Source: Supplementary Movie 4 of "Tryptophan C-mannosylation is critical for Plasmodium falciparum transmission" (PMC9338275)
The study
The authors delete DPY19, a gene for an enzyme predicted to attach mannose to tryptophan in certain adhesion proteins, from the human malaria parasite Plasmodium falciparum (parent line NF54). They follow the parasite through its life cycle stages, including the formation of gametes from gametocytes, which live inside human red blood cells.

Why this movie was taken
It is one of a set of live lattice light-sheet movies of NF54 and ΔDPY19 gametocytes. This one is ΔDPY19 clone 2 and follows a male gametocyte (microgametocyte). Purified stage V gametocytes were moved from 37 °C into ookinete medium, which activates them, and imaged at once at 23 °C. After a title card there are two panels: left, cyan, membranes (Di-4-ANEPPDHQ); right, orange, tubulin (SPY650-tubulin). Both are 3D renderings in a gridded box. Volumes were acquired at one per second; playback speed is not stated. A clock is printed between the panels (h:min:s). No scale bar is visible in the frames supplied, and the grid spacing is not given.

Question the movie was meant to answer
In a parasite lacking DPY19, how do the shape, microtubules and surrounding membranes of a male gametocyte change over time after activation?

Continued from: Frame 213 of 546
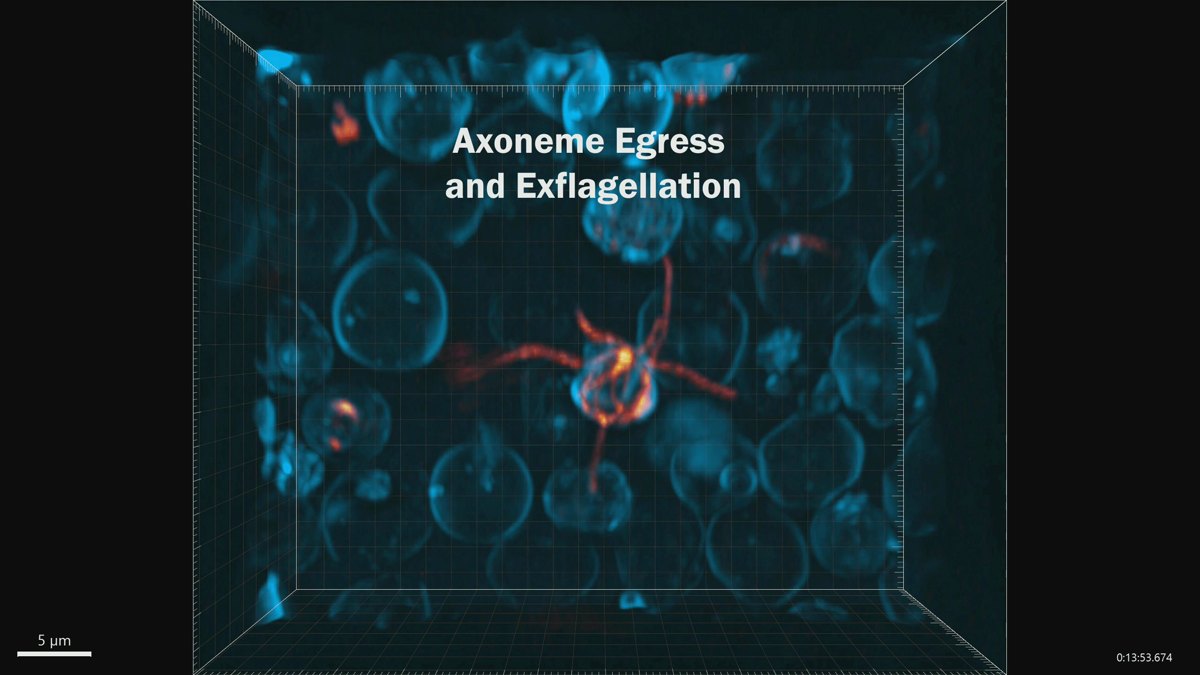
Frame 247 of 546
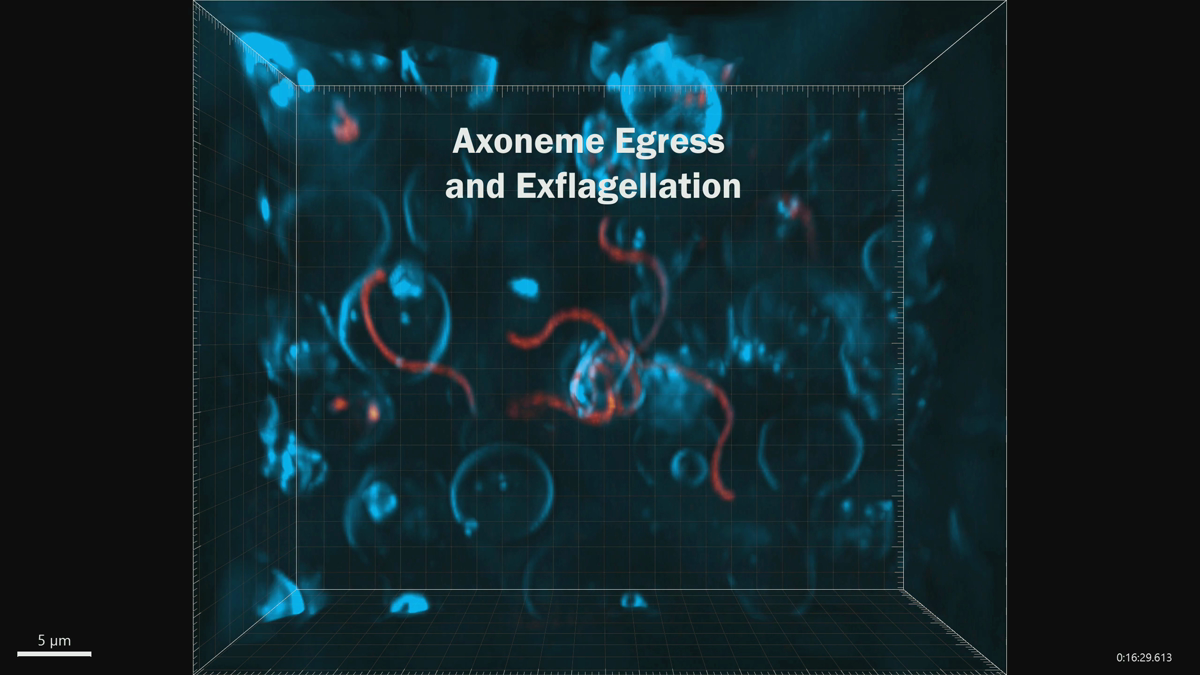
The male has now released a microgamete that was beating hard as it left. At 14:11 the flagellum nearest a neighbouring red cell is smeared into a fan of repeated strands, as expected when an axoneme swings faster than a volume is scanned. By about 14:20 it has separated, and a free axoneme about 12 to 13 µm long lies along that cell, with a clear gap from the body that persists to 16:29.

The other flagella stay attached. Two lengthen to about 11 to 12 µm and bend into waves, while the lower one curls and swings from below the body to its side by about 15:20. Coils remain inside but dimmer, consistent with axonemes leaving, although bleaching may contribute. Di-4-ANEPPDHQ still draws a closed outline around them.

Motility then wanes quickly. The free gamete shifts by less than 0.2 µm between samples, and from about 15:40 most attached flagella look crisp and change shape slowly, where vigorous beating should blur them. Axonemal dynein therefore worked at first and then slowed. Adhesion to the red cell, light damage, the taxane-based tubulin dye, lost energy supply or missing DPY19 could each contribute.

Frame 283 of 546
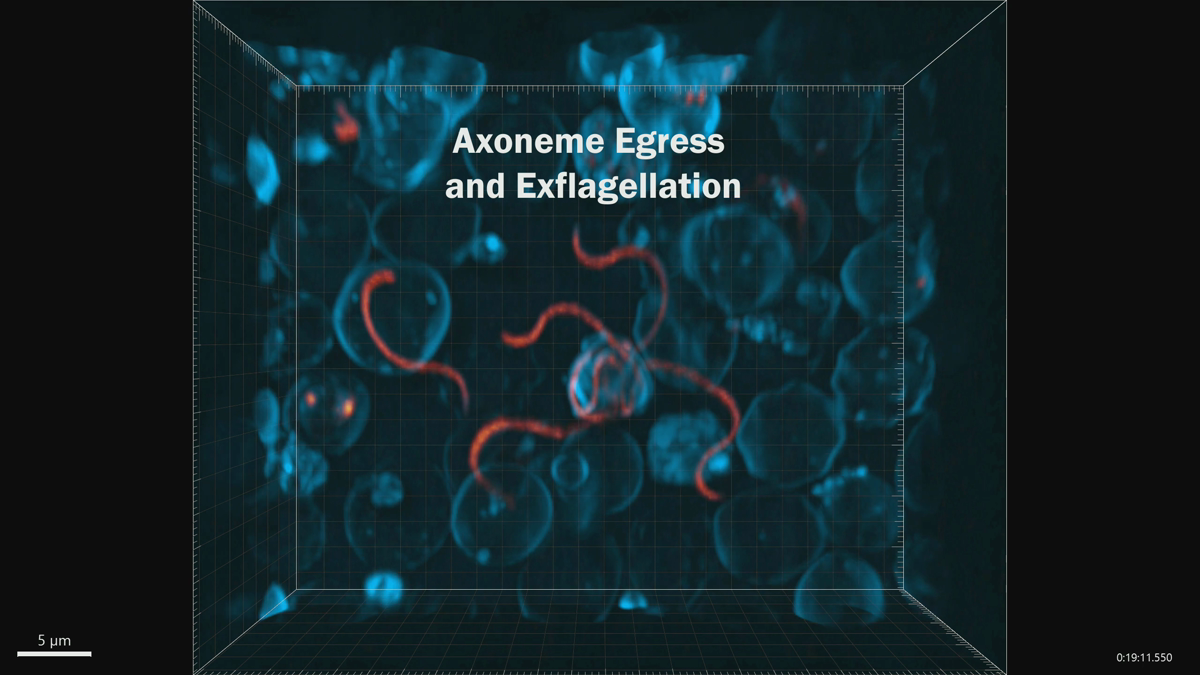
The ΔDPY19 male's exflagellation has largely stalled. The released microgamete keeps the same bends and position beside the red cell, and three attached flagella only shift or curl slightly over nearly three minutes. Small membrane bodies associated with that red cell shift and the neighbouring two-focus cell turns, so free objects still move. Working dynein should pass bends along an axoneme, so these nearly fixed waves suggest beating has mostly stopped; adhesion could hold a gamete in place but would less easily freeze its shape. In an NF54 recording from this study, another male's flagella also go from thrashing to nearly fixed bends by about 14:30 to 20:00, so such a stall needn't come from missing DPY19; light damage, the tubulin dye or lost energy supply are likelier.

The exception is the lower flagellum. It shows only a short, blurred stretch until about 17:23, then by 17:47 to 19:11 lies curved over roughly 11 µm outside the body. It may be uncoiling late, or swinging from depth into view. Coils persist inside the membrane-labelled residual body, so the interior hasn't emptied, and no second microgamete detaches.

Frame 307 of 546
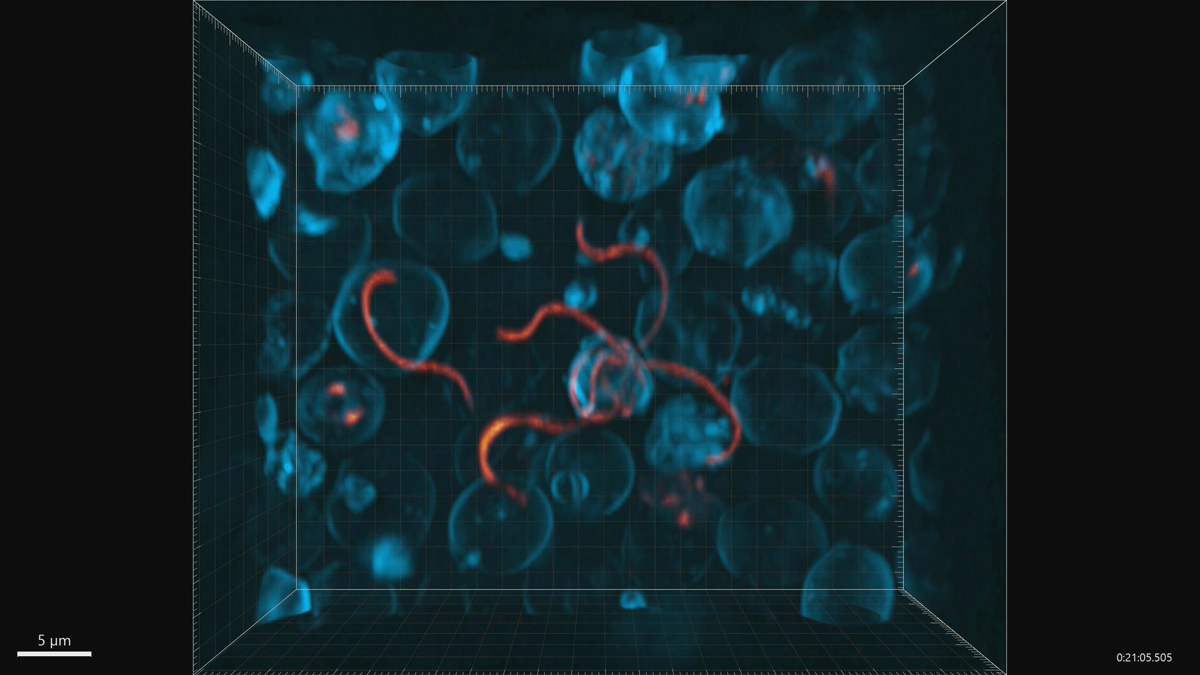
The ΔDPY19 male stays arrested partway through exflagellation, with one microgamete free and the other axonemes still attached to or coiled within the residual body. The free gamete keeps the same bends beside its red cell for another two minutes, and two of the attached flagella hold nearly the same waves, so there is still no sign of sustained beating.

The exception is the flagellum reaching the mottled, membrane-rich cell. Between 19:11 and 19:47 its distal hook folds inward by about 2 to 3 µm against that cell, then largely holds there to 21:05. Residual dynein activity could produce this, but a single bend without a travelling wave could equally come from contact or a nudge from the cell. The apparent shortening is probably curling, not microtubule loss, since the shaft stays intact.

The tubulin-spotted body that appears beside this flagellum at 21:05 probably drifted in; nothing shows it coming from this male. No second microgamete detaches.

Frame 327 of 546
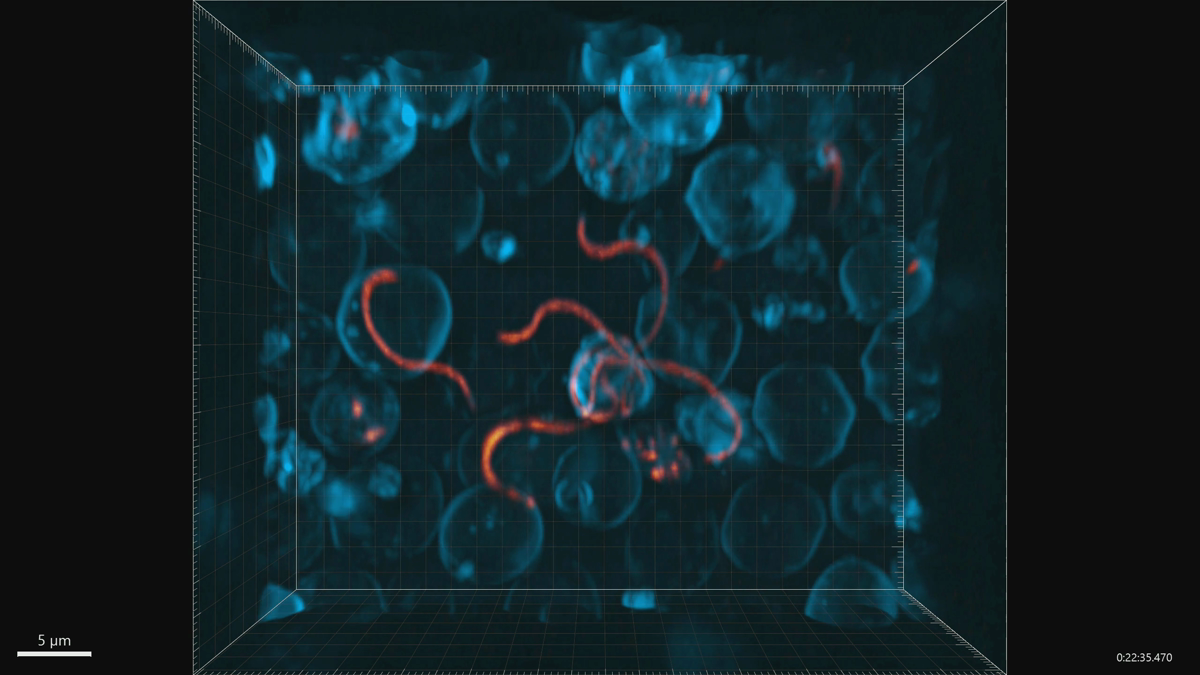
The ΔDPY19 male remains stalled: over another 90 seconds its free microgamete keeps the same bends, and the attached flagella and inner coils barely change. No second gamete detaches. Small membrane bodies on or inside the neighbouring red cell keep shifting while the gamete beside them stays fixed, so the medium isn't holding everything still. The lower flagellum's tip moves only slightly, along with the red cell it overlaps, which suggests passive displacement.

The hooked flagellum holds its curve even as the mottled cell shifts and fades, probably sinking deeper. Continued pressure from that cell is therefore a weaker explanation for the hook; an axoneme locked in a bent state, with dynein no longer cycling, fits better, though the cause remains open.

The tubulin-spotted body drifts toward the residual body from outside, supporting a separate origin. It now resolves into a cluster of roughly eight or more discrete spots, possibly the many spindles or daughter-cell microtubules of an asexual schizont, but without a DNA marker that is a guess.

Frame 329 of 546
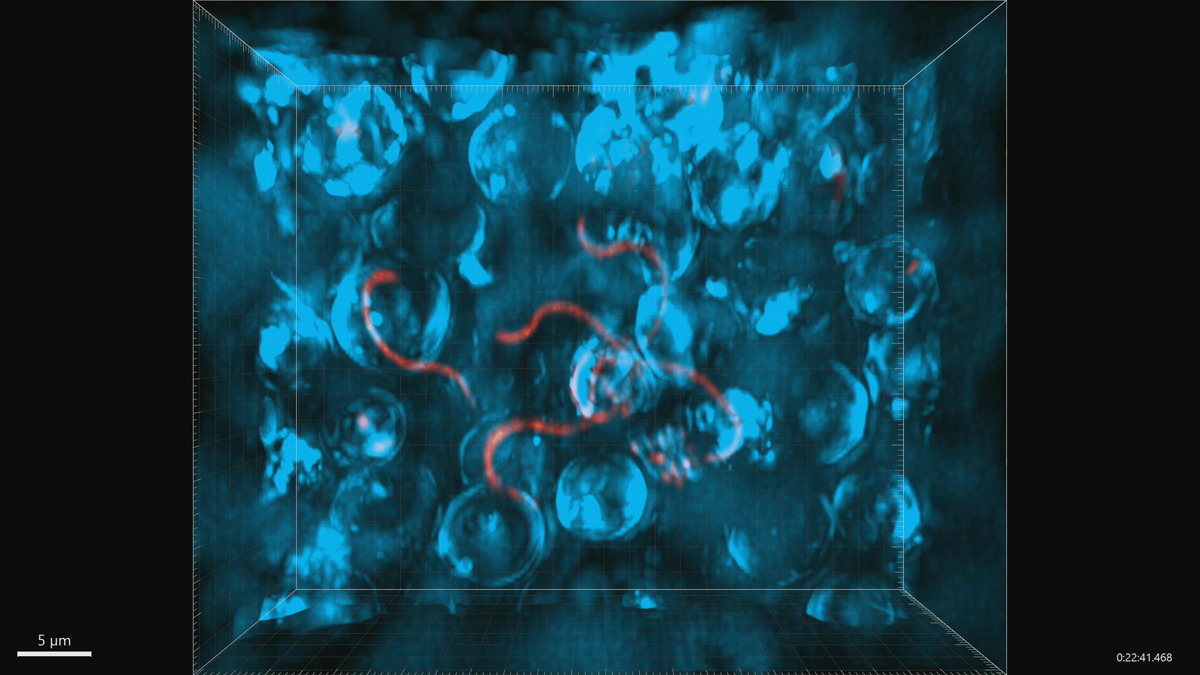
The ΔDPY19 male remains stalled, with no sign that its egress has advanced over these six seconds. The free microgamete and the visible attached flagella keep the same bends and positions, coils remain within the residual body, and no second gamete detaches. Six seconds would be ample for normally beating axonemes to change shape, so this fits arrested motility, though its cause is still open.

The abrupt Di-4-ANEPPDHQ change, with thick patches and fringes across every cell and signal rising even in the medium, is probably a change in imaging or processing. Sudden field-wide lysis or dye redistribution is a weaker explanation, because the tubulin structures beside these membranes neither shift nor break up. The bright patches therefore can't be read as membrane rupture, new vesicles or gamete membranes, and the stronger signal on one side of the residual body isn't evidence of a late membrane event. For now, tubulin is the safer guide to this cell's state.

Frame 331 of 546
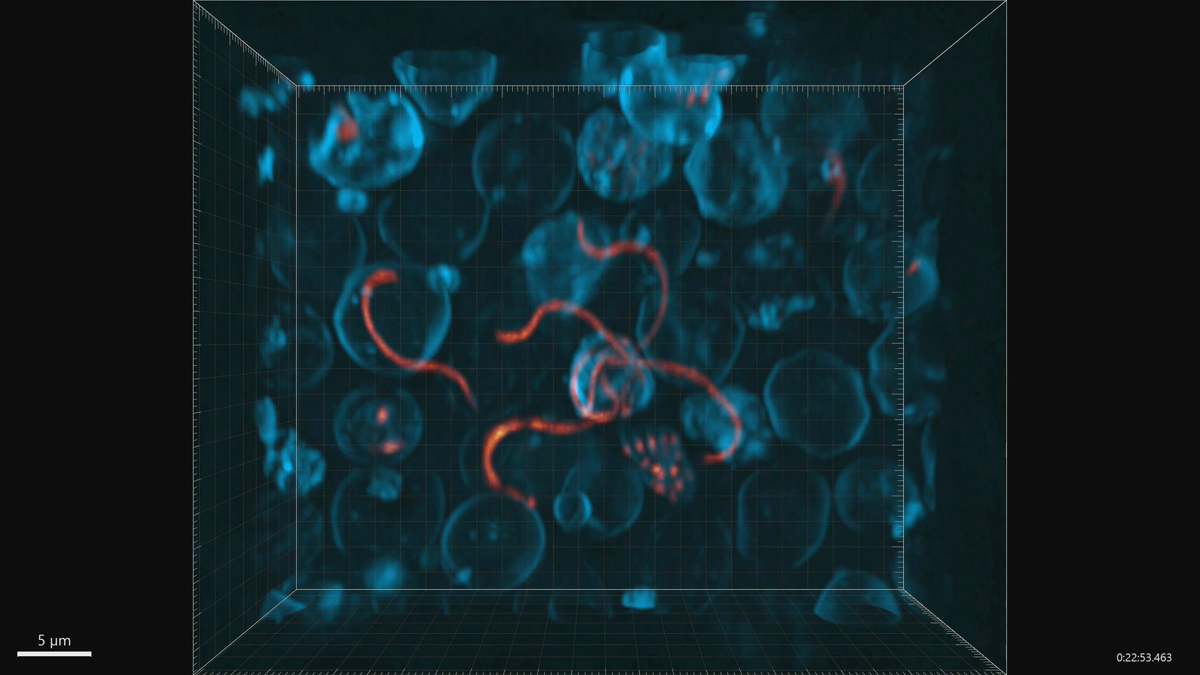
The ΔDPY19 male remains arrested, with one microgamete free, four flagella still attached and axonemes coiled inside the residual body. Over these 12 seconds neither the free gamete nor the flagella pass a bend along their length, and no second gamete separates.

The neighbouring membranes have come through intact: Di-4-ANEPPDHQ again traces thin, continuous outlines around the red cells. Lysis would not reverse this way, so the earlier patches were an imaging or processing fault.

Around the residual body the dye draws a closed outline 5 to 6 µm across, crossed by bright inner bands. That fits host or vacuole membrane still wrapping the parasite, though the layers can't be told apart. At least two or three curved strands lie inside. These may be unreleased axonemes or the inner parts of the attached ones, so they can't yet be counted toward the usual eight.

The nearby spotted body resolves into ten or more short, aligned tubulin rods. That fits daughter-cell microtubules in an asexual schizont slightly better than spindles, though its identity is still a guess. The two-focus cell has turned, so free cells are still moving around the stalled flagella.

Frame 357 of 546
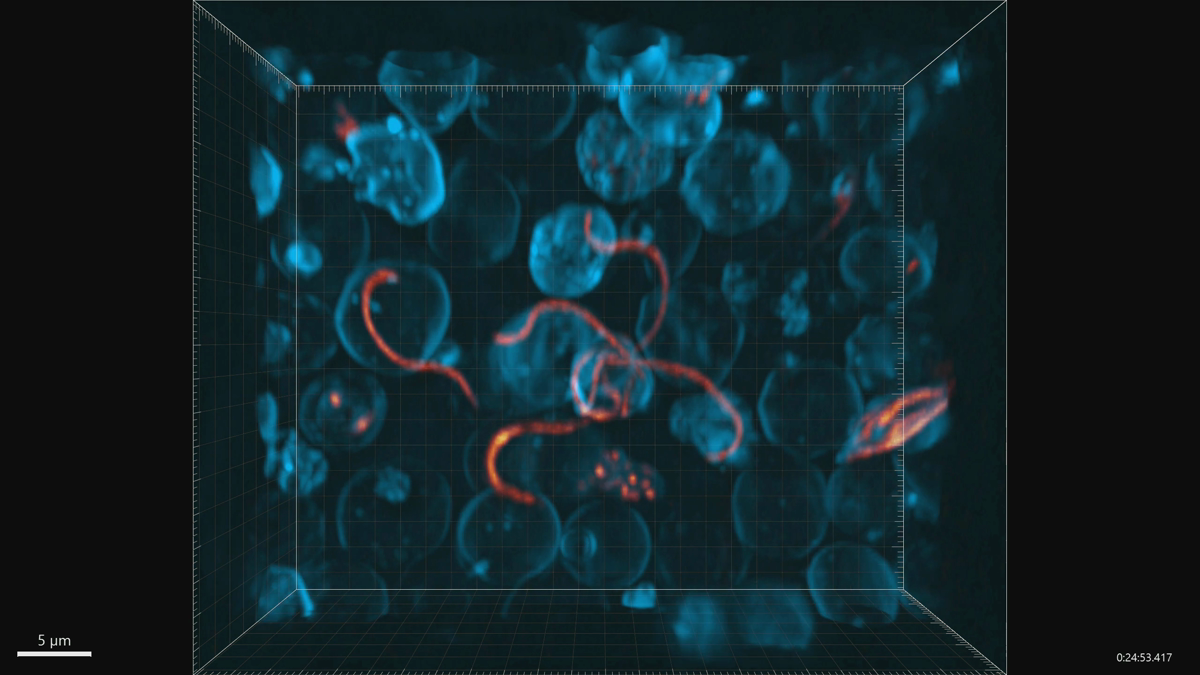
The ΔDPY19 male makes no further progress over these two minutes. Its free microgamete and four attached flagella keep their bends, coils remain in the residual body, and no second gamete separates. Membrane bodies still move around the red cell beside the free gamete. The lower flagellum's tip shifts by less than about 1 µm as the red cell it touches moves, and the upper tip shifts similarly beside a mottled cell, so contact explains both better than renewed beating.

A second tubulin-rich cell drifts in by 23:35 and settles as a tapered body about 7 to 8 µm long, with bright strands along its edges and a dimmer centre. This fits a gametocyte that has kept its microtubule sheath and not rounded up nearly 25 minutes in, possibly the one that left earlier. A male with aligned axonemes is less likely but possible. NF54 recordings from this study also contain brightly sheathed, elongated gametocytes 15 to 20 minutes in, so an unresponsive sheathed cell is not a sign of losing DPY19; it may be a female or an immature cell.

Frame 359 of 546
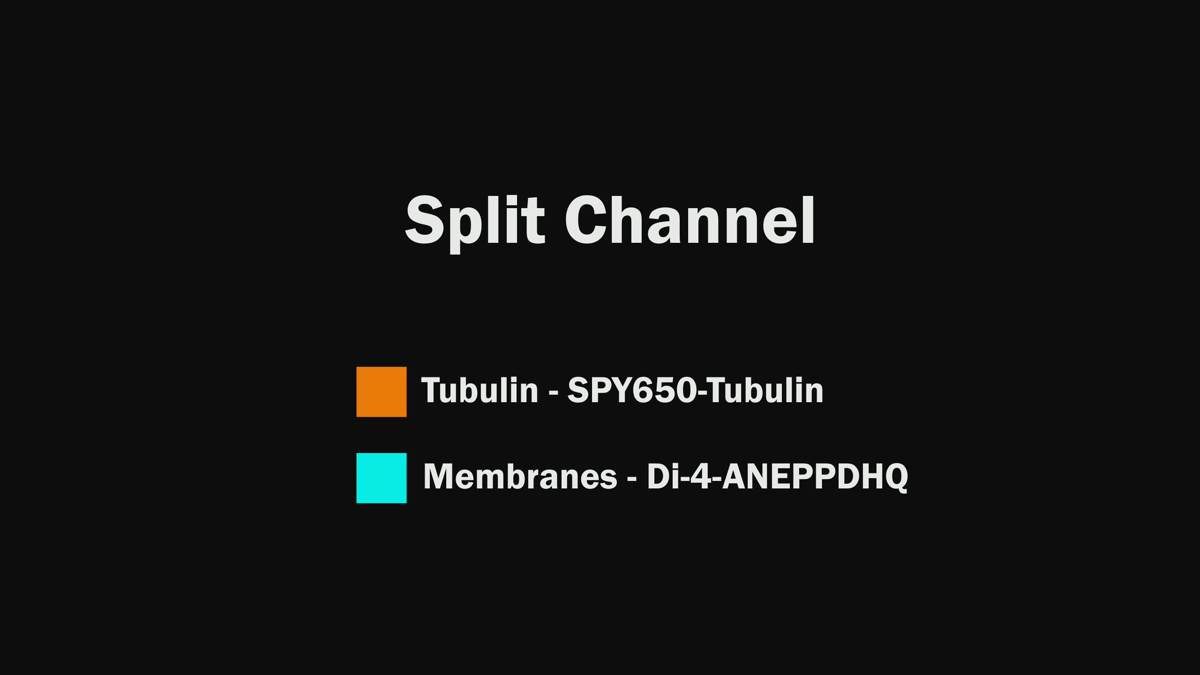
The ΔDPY19 male can't be followed here, because a title card interrupts the recording. It was last seen at 24:53, stalled with one microgamete free, four flagella attached and coiled axonemes still in the residual body, so nothing new can be said about egress or motility.

The card announces tubulin and membranes shown separately, which could help with what the merged view left open. Di-4-ANEPPDHQ alone may show whether the host membrane around the coils opens or collapses between 13:17 and 13:29, and whether the pointed tip marks the exit site. It may also show membrane along the flagella: a microgamete is normally an axoneme and nucleus wrapped in parasite plasma membrane, but bright tubulin could mask that thin layer. If the same recording replays, it will be a second look at this one male, not independent evidence.

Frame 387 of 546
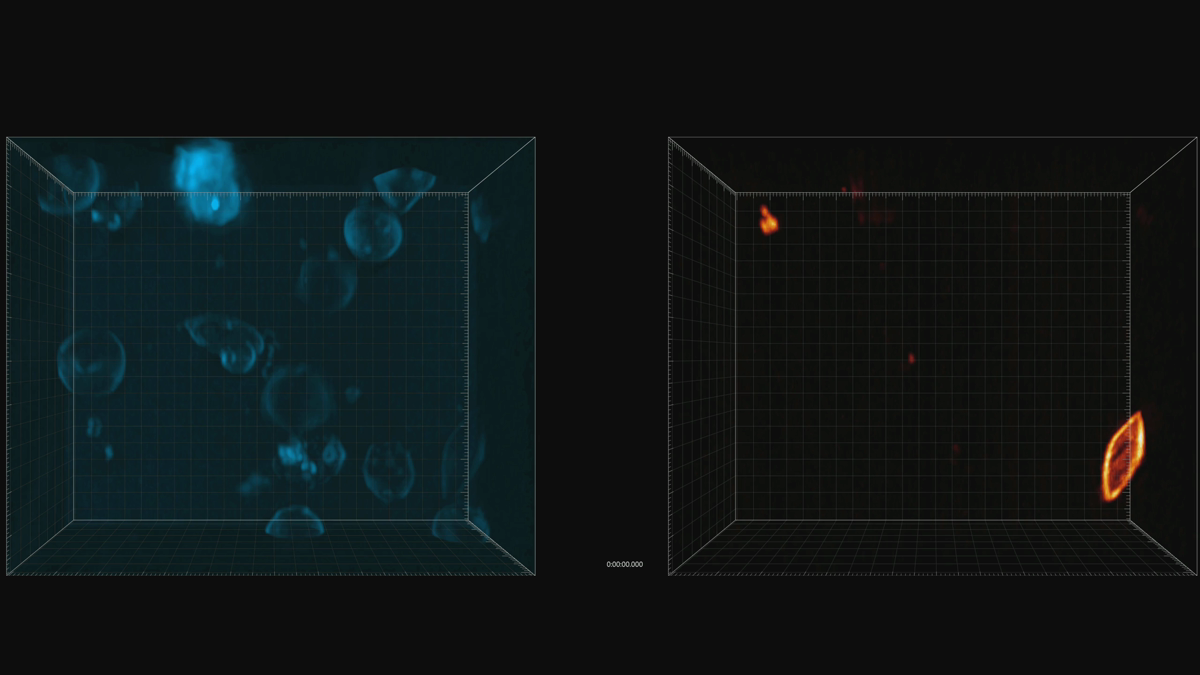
The recording restarts at clock zero, so this is a second look at the same ΔDPY19 male, before axoneme assembly. With tubulin separated from membrane, the two-lobed cell has almost no polymerised tubulin: one faint spot lies at its smaller lobe, while a neighbouring gametocyte shows a bright, complete sheath under the same dye. This is probably a normal male starting state rather than an effect of losing DPY19. An NF54 male in this study is just as empty at clock zero while still elongated, and in *P. falciparum* the sheath is progressively dismantled as gametocytes reach stage V (PMC8789139). The rod seen near 1:10 is then newly assembled, as expected of a first spindle, rather than a sheath remnant. The larger lobe still looks elongated and tapered, so the male has probably not finished rounding, although some of the cell may lie outside the volume.

Di-4-ANEPPDHQ faintly traces the sheathed gametocyte, closely following its tubulin shell. That fits tightly apposed parasite, vacuole and host membranes, which the dye can't resolve individually.

